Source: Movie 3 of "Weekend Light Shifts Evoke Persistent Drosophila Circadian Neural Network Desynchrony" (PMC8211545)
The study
The authors culture whole brains from adult male Drosophila and image luciferase reporters of clock proteins for about 11 days under simulated day/night light schedules. Many clock neurons sense light directly; the compound eyes are another light input.

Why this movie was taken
It compares brains with and without compound eyes under the unshifted control schedule. All brains carry XLG-PER-Luc, a luciferase reporter of the clock protein PERIOD; greyscale brightness is bioluminescence, with some signal from non-clock cells. Left column: three brains with compound eyes attached. Right column: three brains with eyes removed. Light schedule: 12 h "day" of 15 min light and 45 min dark each hour, then 12 h dark; the caption gives 9 days of this, then 2 days of constant darkness (the text describes about 8 days). Images are taken in darkness, averaged in 45-min bins; 5x objective, 25 °C. Printed clock in days, 0.042 to 10.906. No scale bar; neuron groups are not labelled.

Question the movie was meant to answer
How does the PER-luciferase signal behave over days in brains with and without compound eyes, in light/dark cycles and in constant darkness?

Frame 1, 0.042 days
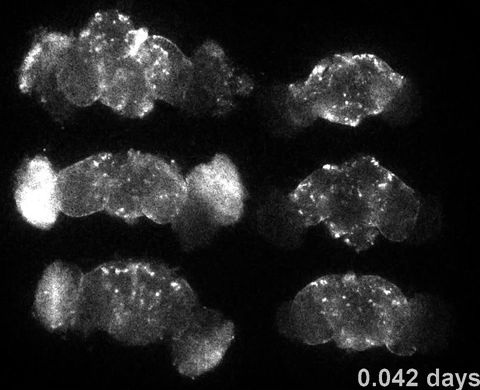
Each brain carries a network of roughly 150 clock neurons (known from other work), clustered mainly in the dorsal and lateral brain, plus clocks in glia and photoreceptors. In each cell, CLOCK/CYCLE switch on *period* and *timeless*; the PER and TIM proteins build up, enter the nucleus late at night and shut off their own genes. Light lets cryptochrome trigger TIM destruction, leaving PER exposed to degradation, so each dawn resets the loop. Photoreceptors add a second, synaptic route from the eyes. The experiment asks whether PER rhythms depend on that route, by comparing brains with and without eyes through light/dark cycles and then constant darkness, when only the internal clocks and their coupling can sustain timing.

At 0.042 days, all six brains are making PER-luciferase. Scattered bright points in the central brain, many near its margins, are probably clock-neuron somata or clusters; the diffuse glow probably includes glia and out-of-focus cells. Attached eyes contribute strongly in the middle and lower brains, consistent with PER in photoreceptors, but the top brain's eyes are dimmer and patchier. The eyeless brains retain abundant point-like signal, so PER expression does not require attached eyes at this moment. One frame cannot show rhythm, phase or synchrony.

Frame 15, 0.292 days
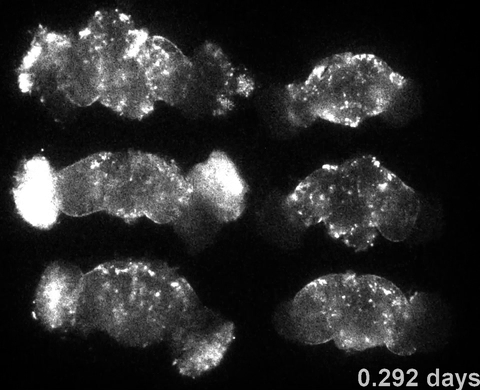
PER-luciferase is building up across all six brains over these six hours, fastest in the attached eyes. Total signal rises by about 35-60% in the top brain's eyes, whose outer margins gain most, so that tissue is more active than its dim start suggested. One middle-brain eye gains about 30%, while its partner saturates over a growing area and hides its true rise. The bottom brain's eyes gain about 17%, with bright points along their rims. These sources are probably photoreceptors or neighbouring retinal cells.

The central brains climb as well, by about 13-17% with eyes and 19-25% without, so this rise does not depend on attached eyes. One top-brain eye rises fastest at the start; most other tissue speeds up after the first few hours. The rise could reflect new PER synthesis, slower PER breakdown, or luciferin uptake and recovery after dissection.

Images come an hour apart here, as expected if the hourly light pulses are running, so this is probably the simulated day. Less than one cycle has passed, so this is not yet evidence of a rhythm.

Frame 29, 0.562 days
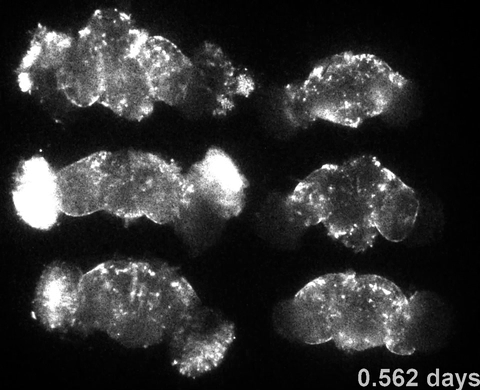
PER-luciferase is still rising in the central tissue of most brains and is now levelling off, with or without attached eyes. Since 0.292 days most central brains have gained about 10-24%, the bottom eyeless brain most; only the top eyeless brain has already crested, near 0.4-0.5 days, and slipped back slightly. In the middle eyeless brain the optic-lobe rim sharpens while several deeper central points fade, and the bottom eyeless brain's rim strengthens. PER-expressing glia at the surface are plausible sources of the rims, though slight flattening or focus drift could also sharpen edges and hide deep cells.

The eyes differ in timing. One middle-brain eye keeps gaining, the top brain's larger eye signal and one bottom-brain eye have levelled off, and the remaining eyes still rise.

Images are an hour apart up to 0.50 days and 45 min apart afterward, as expected if the light pulses have just stopped. PER-luciferase is therefore probably cresting around lights-off. In intact flies PER in these cell types is highest around dawn [PMC11839939], so reporter kinetics or a first-day culture transient may be setting this timing.

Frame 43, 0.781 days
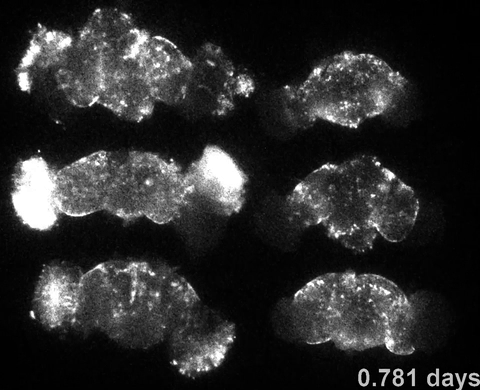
PER-luciferase is now falling in the central tissue of all six brains, by about 10-17% since 0.562 days. The eyeless brains lose as much (11-17%) as the eyed ones (10-16%), so the fall does not require attached eyes. In the middle eyed brain a group of points just below the dorsal margin dims most abruptly between about 0.63 and 0.69 days, while one deeper point in the same brain brightens and stands out more. That abrupt step could include a small focus change.

The losing cells are probably degrading PER faster than they make it. In fly clock cells, DOUBLETIME phosphorylates PER and marks it for destruction once repression has lowered new synthesis. The fall starts about when the light pulses probably end, so light-triggered breakdown is an unlikely cause. The persistent point may be a cell or group at another phase. Declining culture health or luciferin supply could add to the fall, but neither alone easily explains uneven change.

The top brain's eyes fall about as much as its central tissue, and the bottom brain's eyes somewhat less. One middle-brain eye still gains; saturation could hide change in its partner. A second cycle must show whether this decline is circadian.

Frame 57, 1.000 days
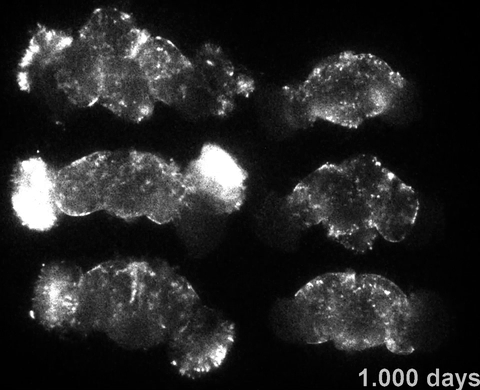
PER-luciferase keeps falling in the central tissue of all six brains, by a further 11-21%, with or without attached eyes, and the loss slows as clock day 1.0 approaches. Most brains are back near their starting brightness, so the tissue has completed one broad rise and fall in about a day. PER loss probably still exceeds synthesis in many cells but is nearing its floor.

The deep point that stayed bright in the middle eyed brain now fades as well, favouring a delayed decline over a cell that barely cycles. Some dorsal points in that brain regain contrast late in the interval, perhaps an early return of synthesis, but the change is small.

Most eye tissue falls with the central brain, in the top brain by about 14% and in the bottom brain by 8-10%. The exceptions are one middle-brain eye, which gains about 12% and saturates over a larger area, and points along the bottom brain's eye rims. Those retinal cells may be accumulating PER on a different schedule or still recovering from dissection; slow tilting of the middle-brain eye may also contribute. This unevenness argues against substrate loss alone. Recovery in the next cycle remains the critical test.

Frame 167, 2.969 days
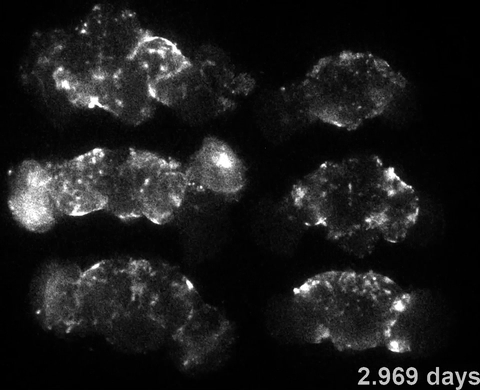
Retinal clocks in the middle eyed brain are now cycling PER daily. Both eyes crest near 1.5 and 2.5 days and dip near 1.97 and 2.97; saturation makes the first dip look shallow. The second dip is much deeper, so more cells are falling together or saturation is hiding less. One eye on each of the other two eyed brains shows a smaller rebound near 2.5 days on top of a steep decline; their partner eyes mostly just decline.

Clock cells in the central brain have partly recovered from the first-day decline. Lateral and surface clusters in the top and middle eyed brains and the middle and bottom eyeless brains are brighter than at 1.0 days, so the cultures still make PER and have luciferin, and this does not require eyes. The clusters may include lateral clock neurons and glia, though flattening could also bring deep cells into focus. The bottom eyed brain and, most strongly, the top eyeless brain are dimmer.

Central tissue in all six brains then falls by about 10-25% between 2.5 and 2.97 days, alongside the eyes. That shared timing suggests a daily PER decline in both, although slow dimming of the cultures contributes.

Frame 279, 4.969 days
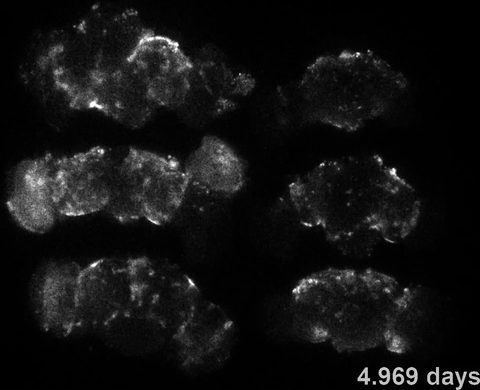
Clock cells throughout the preparation are running a daily PER cycle, strongest in the middle eyed brain's retina. Both of its eyes are low near 3.97 days, half risen by 4.25, saturate part of the display at a crest near 4.55, half fallen by 4.78 and dim again by 4.97. Many photoreceptor clocks are probably accumulating and degrading PER together. One eye of the bottom brain and one of the top brain rise about 30-40% in the same rhythm, perhaps with fewer surviving or cycling cells.

The central brain cycles in step but more shallowly. In all six brains its signal rises slightly or holds against the slow dimming until about 4.5 days, then drops 19-27% by 4.97. Eyeless brains do this at the same time as eyed ones, so neither attached eyes nor scattered eye light is needed. The source may be clock neurons, glia or both.

Image spacing places the rise in the lit half of each day and the fall in the dark half. Compared with 2.97 days, at the same phase, most clusters are weaker in every brain. Damping, cell loss, luciferin decline or focus could each lower them.

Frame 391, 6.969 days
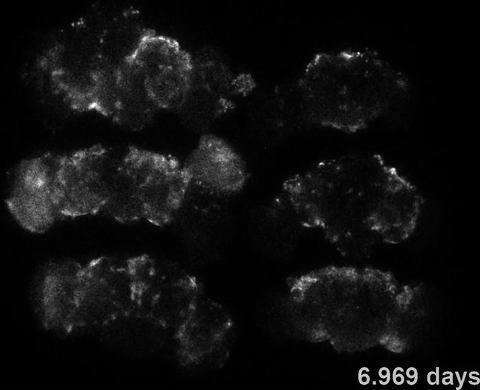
Retinal and central clocks are cycling PER with the same daily phase as two days ago. The middle brain's eyes are low near 5.97 days, half risen by 6.29, crest near 6.56 and are half fallen by 6.78, within an hour of the day-4 timing, so the period matches the 24 h schedule. With light/dark cycles still running, this could be an entrained clock or one partly driven by light. One eye each of the top and bottom brains rises about 25% and falls again in the same rhythm.

Central tissue cycles with them: it climbs about 7-16% from 5.97 to 6.55 days, then falls 12-19% by 6.97. The eyeless brains (up 7-11%) share the timing of the eyed ones (up 8-16%), so many central cells remain roughly in phase without eyes.

Beneath the cycle everything is weakening. Middle-brain eye peaks are nearly 20% lower than on day 4 and saturate over much less area, and central signal is 16-22% lower than at the same phase two days ago. Damping, cell loss or luciferin decline could all contribute; wholesale drift out of phase is less likely while the pooled rhythm stays clear.

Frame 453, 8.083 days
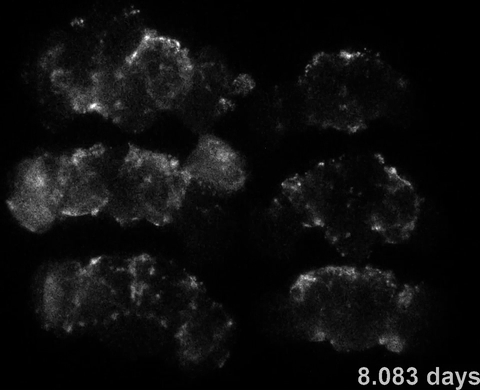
The photoreceptor clocks in the middle eyed brain complete another PER cycle at an unchanged phase. Both eyes are half risen by 7.29 days, crest near 7.56, are half fallen by 7.78 and reach their trough near 7.97, the same clock times as the day before within one image. This cycle still falls within light/dark, so it cannot separate a self-sustained clock from one helped by daily light.

Central tissue cycles with the retina in every brain, climbing about 4-16% to near 7.5 days and falling 17-20% by 7.97. Eyeless brains show it too, so this is PER cycling in central cells and not merely scattered eye light. In the middle eyed brain, dorsal clusters, one close to an eye, brighten around 7.4-7.6 days and then weaken; there, nearby eye light may add to a genuine central rhythm.

Comparing troughs a day apart, central signal has declined 6-14% with or without eyes, most in the top eyeless brain, while many bright marginal clusters persist. By 8.083 days the next rise is only beginning.

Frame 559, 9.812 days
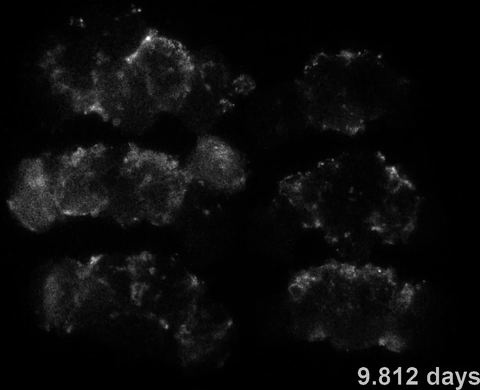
Retinal and central clocks now run a PER cycle without light. Images come an hour apart only until 8.5 days and every 45 min after that, as expected if the last light pulses ended there, so the caption's nine light days fit and day 9 is the first without light. Stored clock timing is therefore driving this cycle.

The middle brain's eyes crest near 8.56 days under the schedule, dip near 8.97, then crest near 9.40-9.43 and are half fallen by about 9.62. The rise is about 2 h earlier and the fall about 4 h earlier than on day 8, consistent with an endogenous period below 24 h once daily light resetting is gone. One eye's peak is nearly 20% lower than the day before and the other's about 25% lower, continuing a decline already under way.

Central tissue shifts with the retina: it crests near 9.4 days and falls 16-24% by about 9.84, in eyed and eyeless brains alike. The rise is clear in five brains (10-16%) and barely visible in the top eyeless brain, the dimmest. Central cells therefore keep a shared self-sustained phase through this cycle without eyes.

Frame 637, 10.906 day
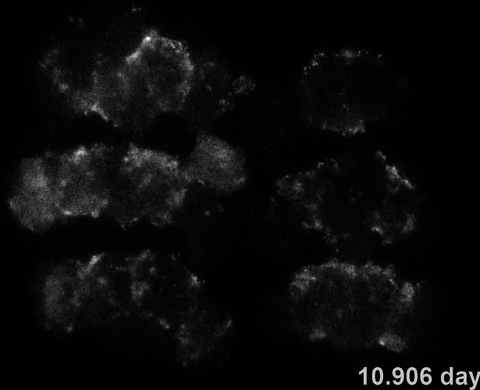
Photoreceptor clocks in the middle eyed brain run a second PER cycle in constant darkness, weaker and broader than the first. Both eyes rise from about 9.84 days, crest near 10.25-10.3 and decline slowly to 10.9. A repeated cycle without light indicates a self-sustained rhythm, now damping: peaks are about 20% lower than on day 9 and the fall is more gradual. Photoreceptors may be drifting out of step, or each clock may be weakening; pooled eye signal cannot tell which. Successive peaks are about 21 h apart, a period clearly below 24 h, though a broad peak makes the figure approximate. Cultured halteres carrying a PER reporter of this type also run short in darkness, about 21 h at 25 °C [PMC7452380].

Central tissue crests again near 10.2-10.3 days, rising 7-15% in the eyed brains and 3-8% in the middle and bottom eyeless brains, then falls 14-26%. The top eyeless brain shows little more than decline and has dimmed most. Eyes are therefore not needed for PER expression to last 11 days or for a central rhythm to persist into darkness, but whether they affect its synchrony requires single-cell traces.

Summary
In fly clock cells, CLOCK/CYCLE drive *period*, and PER then represses its own gene and is degraded. Light resets this loop through cryptochrome and, in the intact brain, through the eyes. All six brains made PER-luciferase for 11 days. Signal rose through most tissue to about 0.5-0.6 days, then fell until about 1.0, with or without eyes. Lateral and surface clusters had partly recovered in four brains by 2.97 days, so the early loss was not simply culture failure.

From then on retinal and central tissue cycled daily. The middle eyed brain's retina was strongest, cresting near clock time .55 each day (4.55, 5.56, 6.56, 7.56, 8.56). Central tissue in all six brains cycled more shallowly, cresting near .4-.5. Image spacing puts the light pulses in the first half of each clock day and the last ones at about 8.5 days. In the darkness that followed, retina and brain both crested earlier, near 9.4 and again near 10.2-10.3 days, except that the top eyeless brain's last crest was lost in its decline. The shared shift indicates self-sustained clocks with a period of roughly 21-22 h. Peaks shrank throughout, well before lights-off, so darkness alone did not cause the loss.

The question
PER-luciferase cycles daily in the central brain with or without eyes during light/dark cycles (about 4.0-8.5 days). Over days 3-8.5 the daily component has a similar phase in both groups (crest at about clock hour 10-12) and similar relative size (about 7-9% of the mean without eyes, 7-13% with eyes, the larger values possibly raised by scattered eye light). A companion control recording of six other brains also cycles, cresting somewhat earlier. The rhythm continues in darkness, clearly for one cycle and weakly for a second, while mean brightness declines in both groups. Attached eyes are therefore not needed for expression, for following the light schedule, or for a free-running cycle; light sensing within the brain is the likely route.

With three brains per group, pooled signal and clock neurons not separated from glia, the movie cannot show whether eyes alter the amplitude, phase or synchrony of clock neurons.

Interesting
1. Retinal rhythms differ sharply between brains. The middle brain's eyes swing by about two thirds or more of their mean through most of the light/dark days; the others swing by about 15-40%. Photoreceptor survival after dissection may differ. The difference is clear, the cause a guess. A viability dye and a photoreceptor-restricted PER reporter, imaged in more brains, would test it.

2. One middle-brain eye keeps a nearly constant swing relative to its mean through day 9 while its absolute peaks halve. That looks more like cell loss or falling luciferin than photoreceptors drifting apart; its partner's relative swing does shrink. I am confident in the loss but not its cause. Cell-resolved traces, a constitutive luciferase control and fresh luciferin could separate these.

3. PER-luciferase crests late in the simulated day and is lowest near its start, roughly opposite to PER staining in intact flies, which peaks around dawn [PMC11839939]. The reporter, the culture or the strobed light could shift it. I am confident of the clock times but infer lights-on from image spacing. PER staining of cultured brains fixed through the cycle would test it.

